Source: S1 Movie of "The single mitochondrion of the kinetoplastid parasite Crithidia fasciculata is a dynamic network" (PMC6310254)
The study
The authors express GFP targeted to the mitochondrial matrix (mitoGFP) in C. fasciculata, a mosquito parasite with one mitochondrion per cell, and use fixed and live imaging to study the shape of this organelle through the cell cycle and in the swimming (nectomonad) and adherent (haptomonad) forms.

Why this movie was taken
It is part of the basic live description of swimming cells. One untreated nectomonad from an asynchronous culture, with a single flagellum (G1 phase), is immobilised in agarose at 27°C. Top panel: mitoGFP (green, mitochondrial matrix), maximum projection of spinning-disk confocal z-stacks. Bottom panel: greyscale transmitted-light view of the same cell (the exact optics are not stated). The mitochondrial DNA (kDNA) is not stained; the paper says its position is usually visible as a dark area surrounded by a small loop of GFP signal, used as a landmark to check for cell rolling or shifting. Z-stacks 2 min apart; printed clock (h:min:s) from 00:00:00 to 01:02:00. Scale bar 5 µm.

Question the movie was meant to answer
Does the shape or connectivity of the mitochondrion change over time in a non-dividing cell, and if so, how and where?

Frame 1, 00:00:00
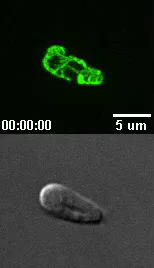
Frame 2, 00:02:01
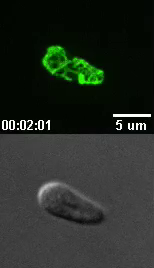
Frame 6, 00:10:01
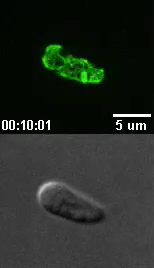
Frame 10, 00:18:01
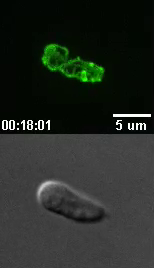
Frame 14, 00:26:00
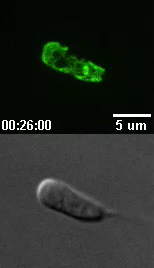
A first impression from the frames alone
A non-dividing cell appears to break and remake mitochondrial links within minutes, before any sign of roll. The frames show a free branch tip at 4 min meeting the base of the bright patch by 6 min. The posterior cap becomes a free-tipped hook by 8-12 min, and a curved tubule closes it again at 16 min. The patch and cell outline barely move in this window, so the roll seen later is a poor explanation. Trypanosomatids are known to divide the mitochondrion at cell division. Repeated opening and closing in a one-flagellum cell without a furrow suggests fission- and fusion-like activity separate from organelle inheritance. That last step is inference, because the maximum projection cannot prove junctions.

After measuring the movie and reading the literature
Parasite's single mitochondrion opens and rejoins between divisions
In one parasite cell that is not dividing, the single mitochondrion appears to join a branch at one place and to open and close a loop at another within minutes, but these are the same events that the source paper marks with arrows and reports as remodelling.

Trypanosomatid parasites carry one mitochondrion, which must be divided whenever the cell divides. The first reader saw its network break and rejoin in a one-flagellum cell before the cell showed any roll.

What cannot be tested comes first. These are maximum projections of a matrix marker at two-minute spacing. Without slices, bleaching or a membrane marker, no junction can be proved, and no movie blocks fission or fusion as a control.

Within those limits, two joinings are seen in this one cell, at 2 of the 2 sites named. A lower branch ends short of the bright patch at 0-4 min (gap minimum 30-54) and meets it at 6 min (103), staying joined through 22 min. The posterior cap opens into a hook at 6-12 min (about 30-40) and closes at 16 min (102-131). Only the hook completes a full cycle, 1 of 2; the lower branch is already free when the movie starts. A second measure finds the lower gap shallow at 0-2 min, so a dim tubule may have bridged it.

One part of the observation came out against the reader. The hook closes as a ring on the cap. The gap between cap and midsection stays open from 2 through 26 min and fills only at 28-30 min, when the cell has rolled.

The timing argument mostly holds. The patch stays 0.88-1.04 µm off the axis until 18 min and crosses it near 26 min. Interior texture correlates about 0.9 across both joinings, but weaker, 0.77, across 8 to 10 min, and its likeness to the first frame declines throughout. The patch is near the rim, so small rolls could be missed.

A second swimming cell shows one brief opening and one opening that never closes again. Attached cells show similar changes by eye. Network remodelling is the best reading, about 75% for at least one site; membrane fusion or fission is an inference, and its machinery is untested.

The result is in the source paper. Fig 4A uses this cell and puts arrows on both sites at the same times. The text reports dynamics in G1, with 12.7 events per 30 min in 17 cells, and its Discussion contrasts this with remodelling limited to organelle division.

What is left is a small caution: this cell rolls from about 22 min, so the 24 min arrow is less secure. Interest is low.

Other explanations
1) Tubules passing or separating at different depths (about 25% per event). For: maximum projection, visible crossings. Against: lower link lasts at least 16 min. Not excluded.
2) Dim continuous tubule that thickens (about 20%, lower site). For: open gap 30-54, or 53-81 by the rim measure, against background 7. Less likely for the hook, though its open values (28-42) are also above background.
3) Movement or twisting of the cap within the cell, or motion during a z-stack (about 15%). Two-minute spacing cannot exclude it.
4) Whole-cell roll (about 10% for 4 to 6 and 14 to 16 min). Against: steady patch and texture. For: insensitive landmark. Roll is the leading explanation for the upper-rim closure at 28-30 min.
5) Light stress or agarose compression provoking the change (about 10%). Network axis lengthens 9.0 to 9.6 µm over the movie; the paper reports no significant phototoxicity.
6) Bleaching, display scaling, repeated frames (<2%).

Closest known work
PMC6310254 (opened): the source; same cell, same times, same reading, with rates from 17 cells. Left as new: only my gap and roll measurements on one cell, which are a check and not a finding. Its Discussion cites earlier suggestions in T. brucei (refs 47, 54, 55), not opened.
PMC5421789 (passages): T. brucei dynamin-like proteins; calls TbDLP the only identified mitochondrial fission protein there; concerns knockdown and division, not live interphase remodelling.
PMC13142502 (passages): C. fasciculata dynamin-like protein found with glycosomes; related machinery, no matching live observation seen in those passages.

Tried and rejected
Fading, saturation, repeated frames: rejected. Gross roll during 4-16 min: disfavoured by measures that do detect the later roll. Cap-to-midsection link remade at 16 min: came out against. A column-wise notch profile was ambiguous because cap and midsection overlap, so row-wise signal and an automatic rim minimum were used; the rim measure weakens the lower-site gap at 0-2 min and cannot isolate the hook ring. S3 and S4 were judged by eye only. Searches 16, 18 and 22 gave no closer live study than the source.

